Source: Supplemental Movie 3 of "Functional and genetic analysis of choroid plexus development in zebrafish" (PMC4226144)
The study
The authors made an enhancer trap zebrafish line, Et(cp:EGFP)sj2, with EGFP in the epithelial cells of the choroid plexus, the tissue forming the blood-cerebrospinal fluid barrier in the brain ventricles. They used it to follow choroid plexus development in live larvae and to run an ENU mutagenesis screen scored on the GFP signal.

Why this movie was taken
It is one of a set comparing wild-type and mutant larvae. It shows the head of a cp140.2 larva, a recessive line from the screen, in dorsal view. Green is EGFP, marking epithelial cells of the diencephalic (third ventricle) and myelencephalic (fourth ventricle) choroid plexus. Live confocal z-stacks, 20× objective, combined into one image per time point; one every 30 min for 48 h from 54 h post-fertilization. Single panel; no scale bar or clock visible in the frames shown.

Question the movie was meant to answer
How do the position, grouping and brightness of the GFP-positive cells change over time in this mutant?

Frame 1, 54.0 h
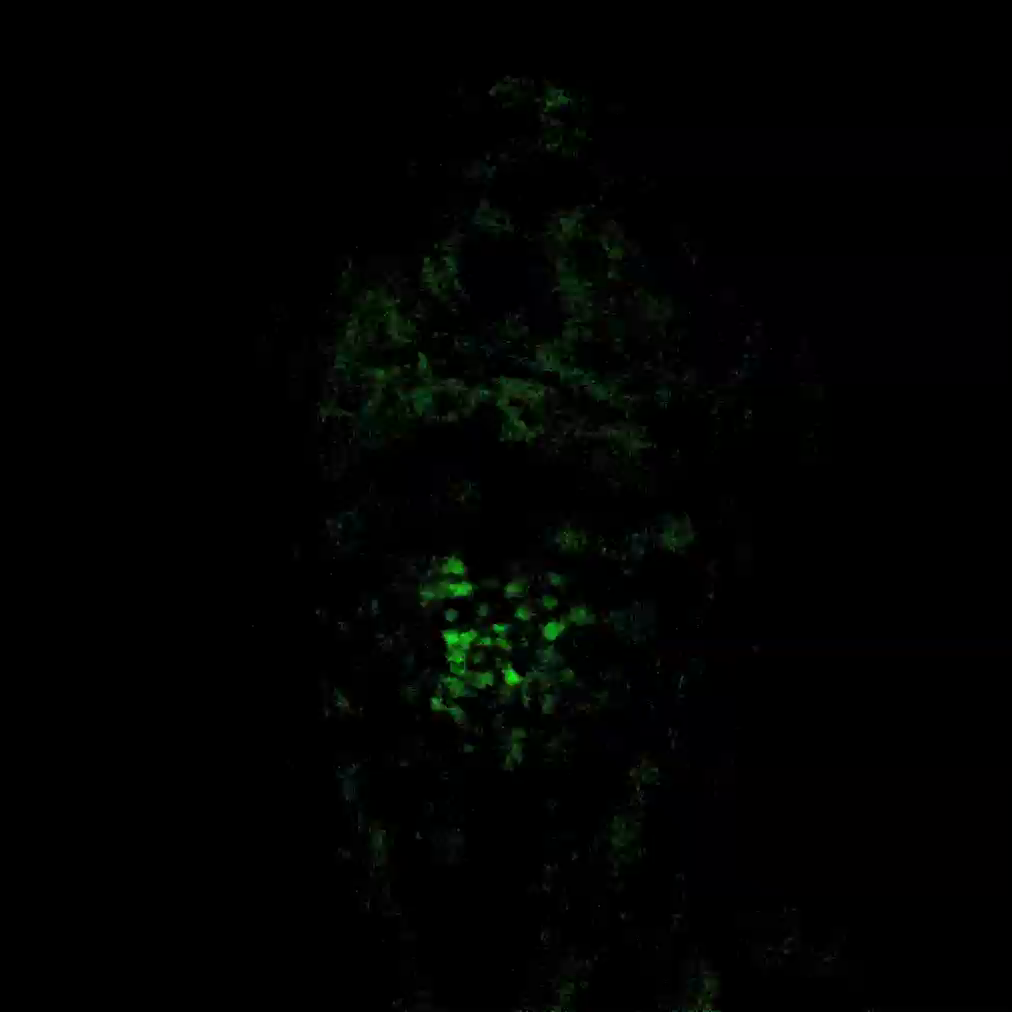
The choroid plexus is a specialised epithelium in the roof of the brain ventricles. Its cells are joined by tight junctions, which seal blood from cerebrospinal fluid, while their ion transporters drive fluid secretion into the ventricle. In zebrafish, a myelencephalic plexus lies over the fourth ventricle in the hindbrain and a smaller diencephalic one over the third ventricle. From other work, the hindbrain plexus begins as cells spread across the thin roof plate, which gather toward the midline over the second to fourth days into a compact cluster. Here EGFP reports cells in which the trapped enhancer is active, so the movie can test whether a presumed cp140.2 larva completes that gathering and keeps its plexus identity.

At 54 h, the hindbrain epithelium has already switched on the reporter but has not condensed. Several dozen positive cells lie across the presumptive fourth ventricle roof, many separated by unlabelled gaps, with a denser, brighter group along one side. Their unequal brightness suggests staggered differentiation, though differences in depth or a tilted head could contribute. No distinct diencephalic cluster stands out farther forward; the weak, diffuse signal there is probably background. This scattered state alone does not reveal a mutant defect, because early normal plexus is also dispersed.

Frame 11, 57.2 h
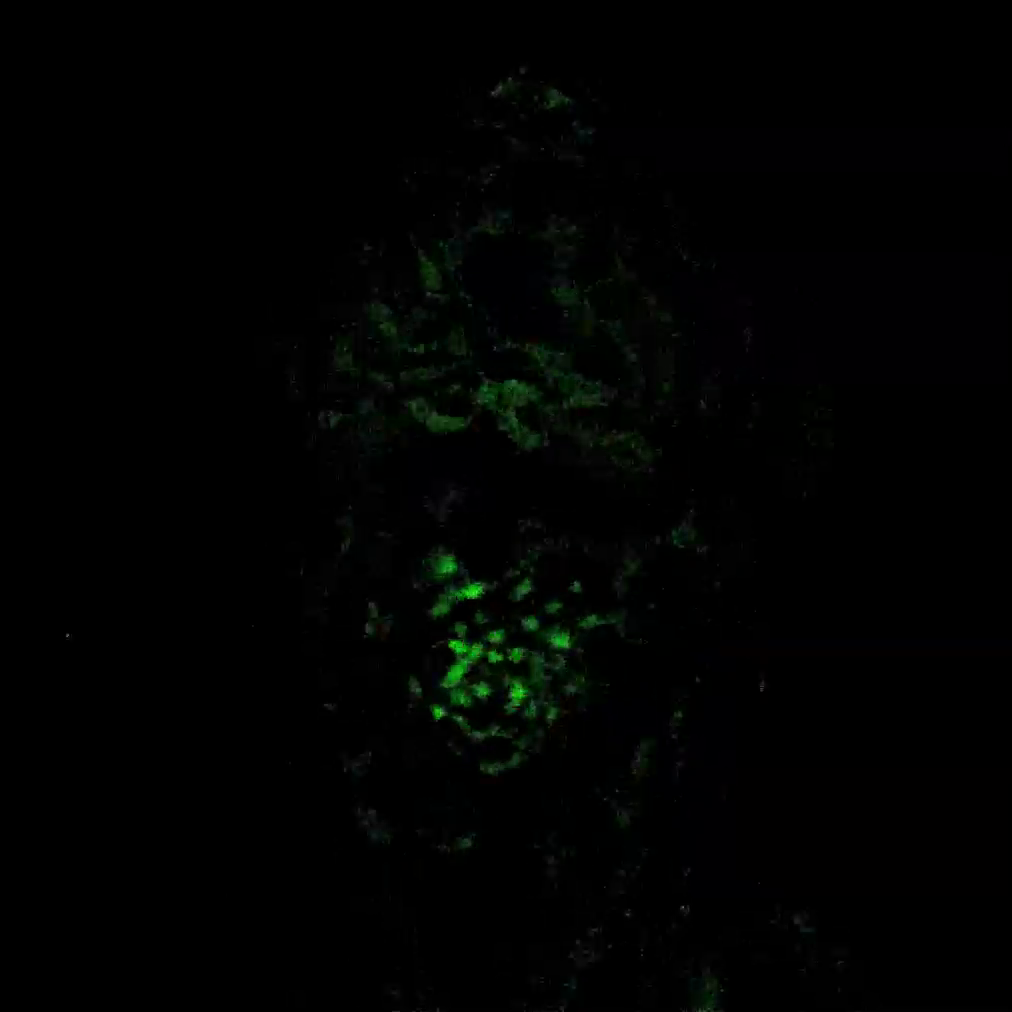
The hindbrain plexus epithelium is not condensing yet. Over these three hours the positive cells largely keep their neighbours, while their field lengthens slightly from head to tail: its most anterior bright cell stays almost in place as the bright cells farther back shift caudally. Because they move together, the roof plate beneath them is probably being stretched by ventricle growth or head straightening, rather than each cell migrating. A small change in mounting could add to this.

At the caudal edge, scattered weak signal becomes a dim arc of elongated cells, clearest from about 56 h. These may be flat roof cells beginning to accumulate EGFP, or cells brought into better view. A cell near the front margin also shifts toward the midline and looks elongated, the only hint of inward movement.

EGFP persists in the bright cells, so plexus identity is being maintained. Still no distinct diencephalic cluster stands out. A delay in gathering cannot be judged over three hours.

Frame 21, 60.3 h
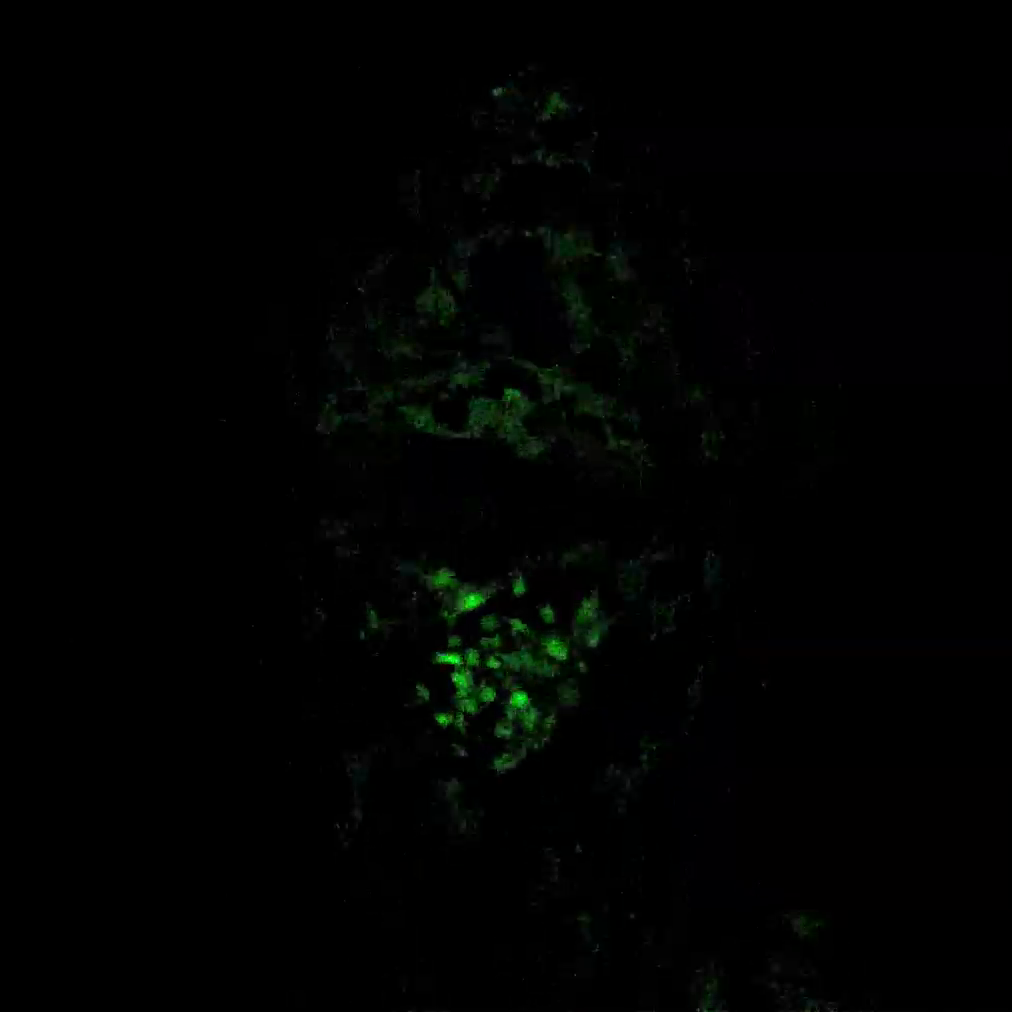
The hindbrain plexus epithelium stops lengthening and shortens slightly from head to tail, which weakens my earlier suggestion of steady roof plate stretching. The two bright cells at its front margin move caudally, the foremost one more, while the caudal edge stays nearly in place. Cells in between shift by a smaller amount, and the weak signal farther forward appears to move a little too, so some of this is probably head drift. The remaining compression could be early gathering or the roof relaxing. Sideways movement is mixed: a few flank cells edge inward, but one bright cell extends outward, so there is no coordinated convergence to the midline.

Dim, broad signal now fills some gaps between bright cells, mainly in the less densely labelled half. Flat neighbours may be switching on the enhancer, or coming into better view. The dim caudal arc has broken into a short patch, so it was not a steadily brightening row. Bright cells keep their EGFP, and no distinct diencephalic cluster has appeared.

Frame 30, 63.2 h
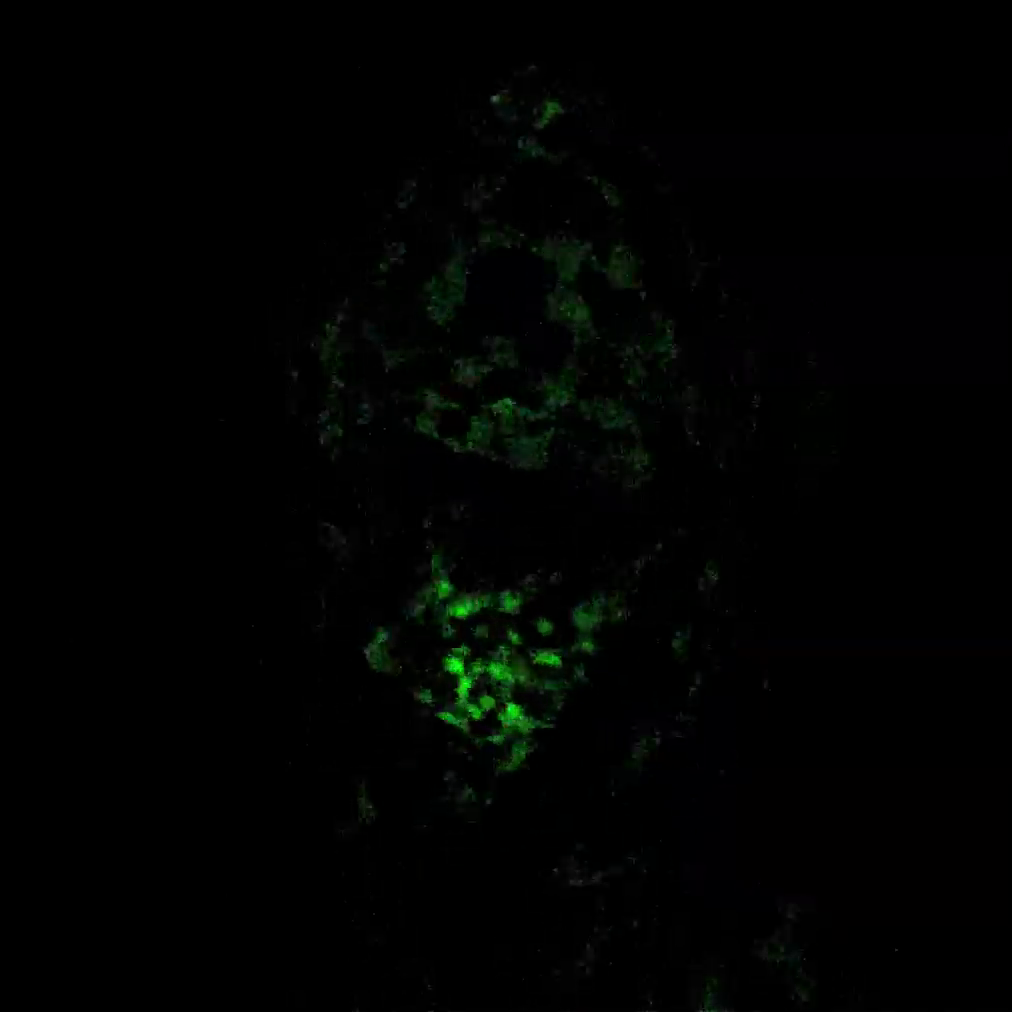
The hindbrain plexus epithelium shows its first modest inward movement, mainly from the less densely labelled flank. The large bright cell there moves toward the middle, while its counterpart on the denser side shifts only slightly, and the gap between them narrows by roughly a tenth. Signal over the midbrain does not move sideways, so whole-head drift is an unlikely cause, although a changing tilt could contribute. This may be the start of gathering, probably by neighbour exchange or shrinkage of the intervening roof, but one front-margin cell moves outward, so convergence is partial.

Front and middle cells also shift caudally while the caudal edge barely moves, continuing the earlier shortening. Weak midbrain signal drifts the same way, accounting for part of the shift.

From about 61.6 h, two front-margin cells become linked by dimmer signal, and the foremost cell gains a thin forward extension. The cells may be stretching along the roof margin, or dim neighbours may be accumulating EGFP. Most bright cells remain separately recognisable, with no compact hindbrain cluster and no distinct diencephalic plexus yet.

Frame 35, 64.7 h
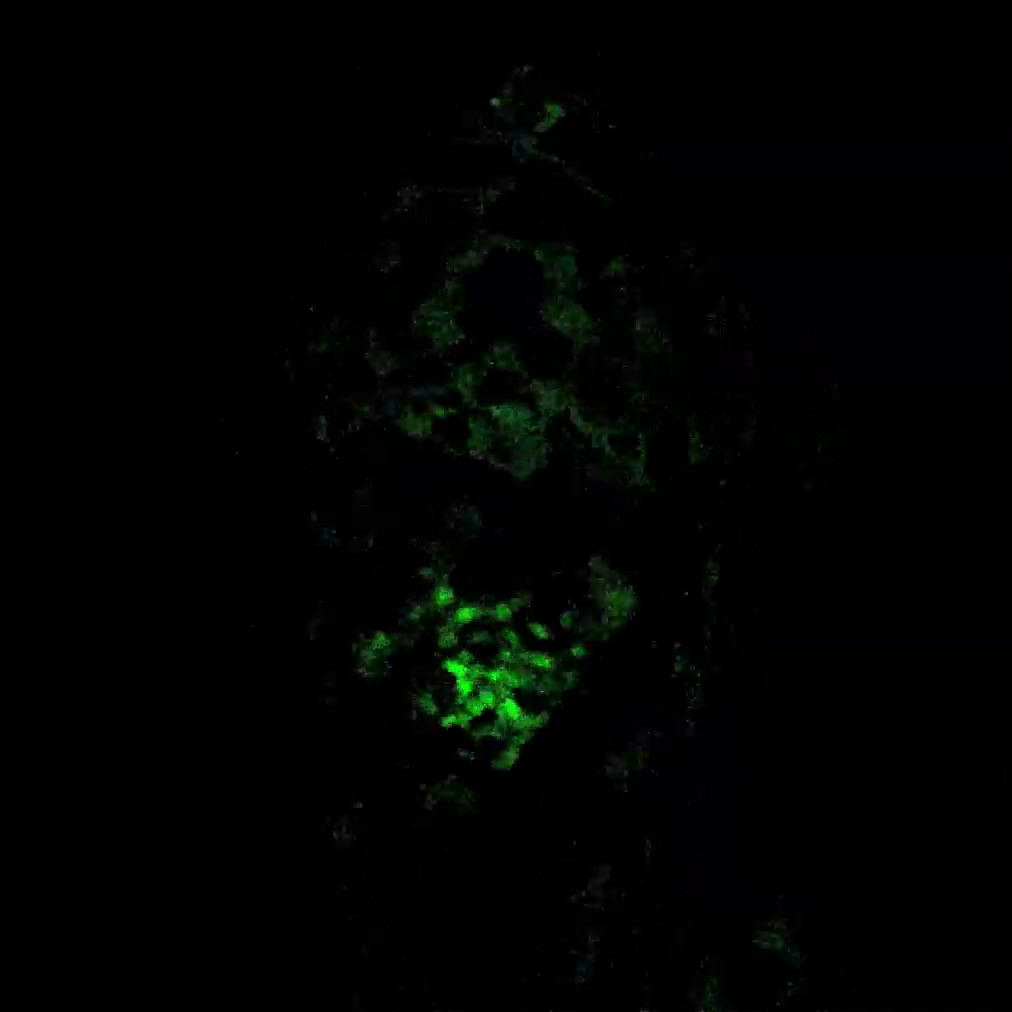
The hindbrain plexus epithelium is now gathering from more than one side, the clearest convergence so far. The two bright front-margin cells close the gap between them by roughly a quarter. Cells on the less densely labelled flank move inward, while their bright counterparts opposite hold nearly still. Front cells shift caudally as several rear cells move slightly forward. Weak signal over the midbrain drifts caudally, so head movement may explain much of the front shift, but not these opposing movements.

Signal also fills the middle of the field, joining formerly separate bright cells. Cells are probably packing together while dim neighbours accumulate EGFP, although overlap in depth could add to this.

The broad, faint patches at both sides do not join this gathering; the one on the sparser flank appears displaced outward. They may be different tissue, or roof cells left behind. The foremost cell's forward extension has faded to fragments, so it was not a lasting process. The hindbrain cluster remains loose, and no distinct diencephalic plexus appears.

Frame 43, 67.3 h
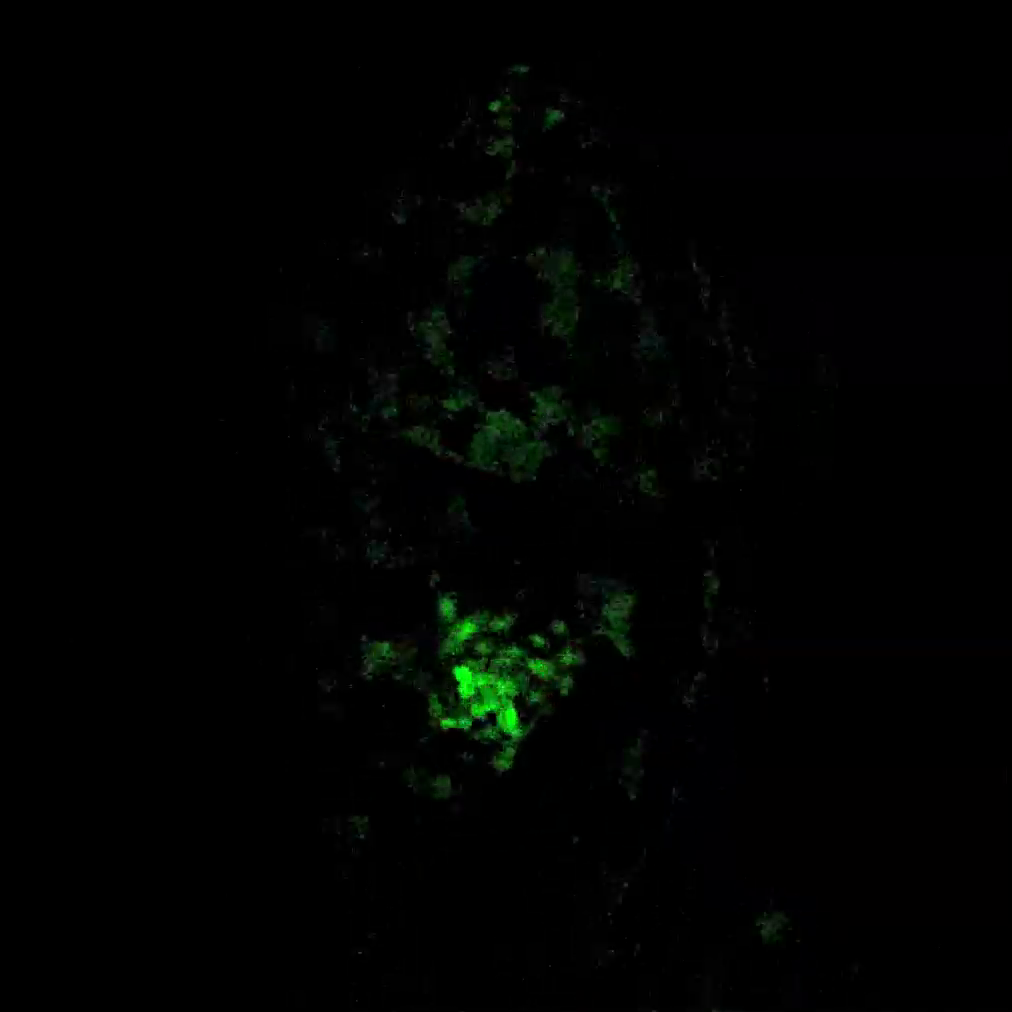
The hindbrain plexus epithelium keeps gathering, and its cells now pack into the front half of the field. The gap behind the front-margin cells fills, mostly by about 66 h, as those cells move caudally while the most caudal cells hold their place. The weak signal farther forward and the side patches also drift slightly caudally, so part of this is head movement, but drift alone would not shorten the field. Several cells on both flanks edge inward too, so the clustering is not only along the head-tail axis. Neighbour exchange or contraction of the roof between labelled cells could produce this slow change.

A few cells dominate in brightness: a joined pair on the denser flank and one cell near the rear that now looks elongated head to tail. They may be accumulating EGFP or stacking in depth. Dimmer signal beside that rear cell fades, while a gap next to it stays open, so packing is uneven. The side patches remain separate, and no distinct diencephalic plexus has appeared.

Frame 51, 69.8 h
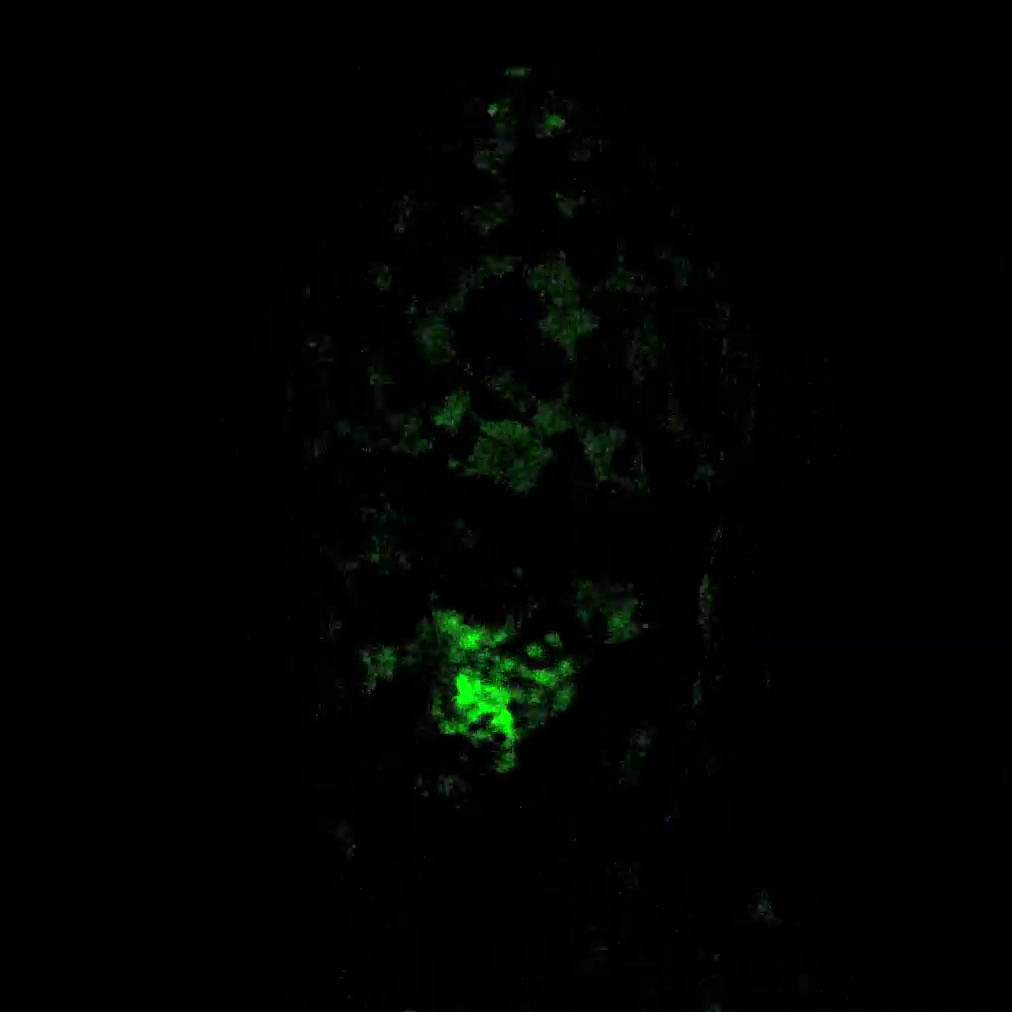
The hindbrain plexus epithelium is building a bright core on its denser side. The joined pair there and the elongated rear cell, separated by dimmer cells at 67.3 h, become ends of one nearly continuous bright band, mostly linked by about 68.5 h and brighter by 69.8 h. The cells between them are probably accumulating EGFP as they pack closer, although stacking in depth could also raise the signal. The band has little net inward movement, so it owes more to filling in than to its two ends approaching each other.

The foremost cell moves caudally and merges with its front-margin neighbour, while the caudal tip barely moves, so shortening continues. The side patches also shift caudally, making head drift part of this. Cells on the sparser flank move mostly caudally and stay dimmer and individually visible, so gathering is asymmetric; a tilted head could exaggerate that. The small gaps beside the rear cell persist, and no distinct diencephalic cluster has appeared.

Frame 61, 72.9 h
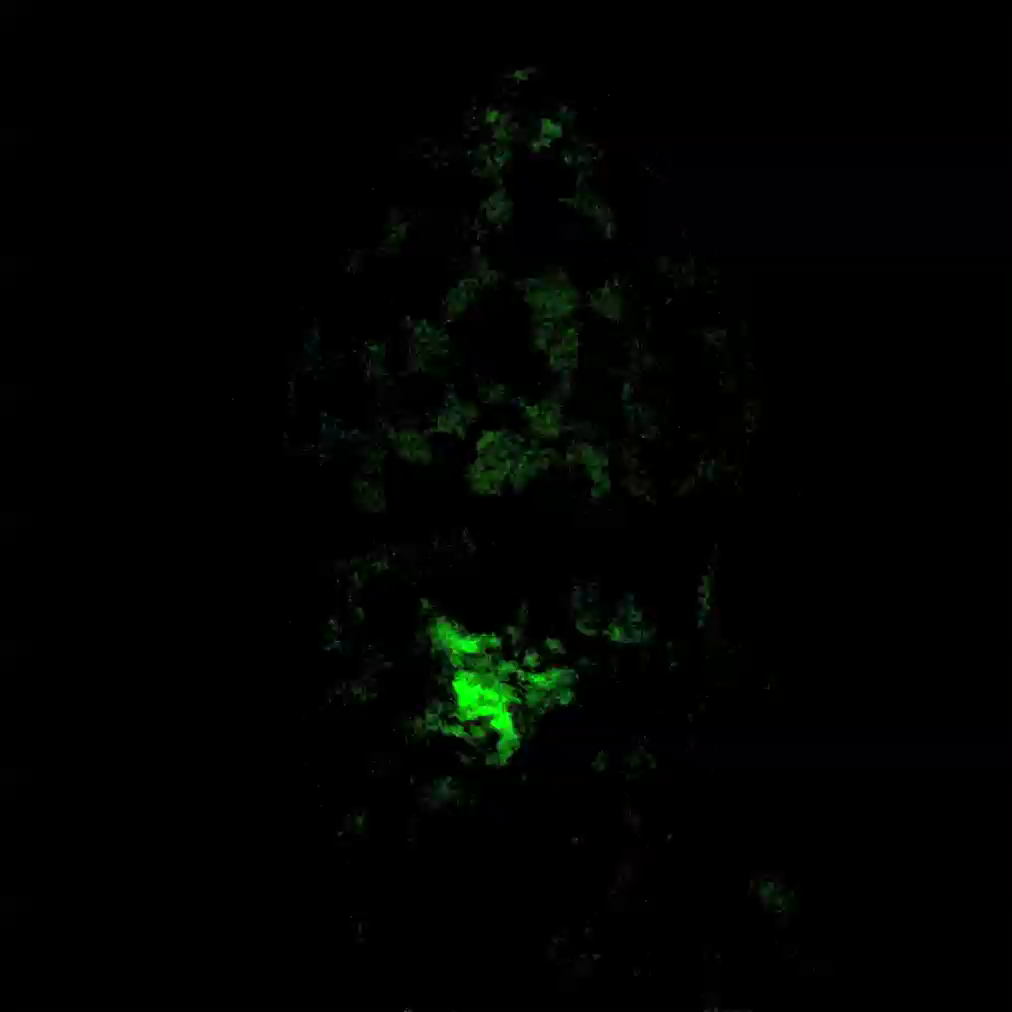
The hindbrain plexus epithelium is consolidating, with little further gathering. Its bright core thickens and extends EGFP caudally through the formerly dimmer tail, while the two front-margin cells become a continuous, brighter bar. Cells there are probably still accumulating reporter as they pack or stack in depth. The front bar edges caudally and the tail tip lies slightly farther forward, so the field still shortens a little; weak signal ahead drifts caudally too, accounting for some of the front shift.

On the sparser flank, cells draw together into a short arm joined to the core, and dim signal behind it fades. A weak rear strand on the denser side reaches outward, so gathering remains incomplete. The foremost cell again shows a thin forward projection, from about 70.7 h, possibly a stretched attachment to the roof margin.

The denser-side lateral patch fades without joining the cluster, supporting a separate or out-of-focus tissue. No distinct diencephalic cluster has appeared.

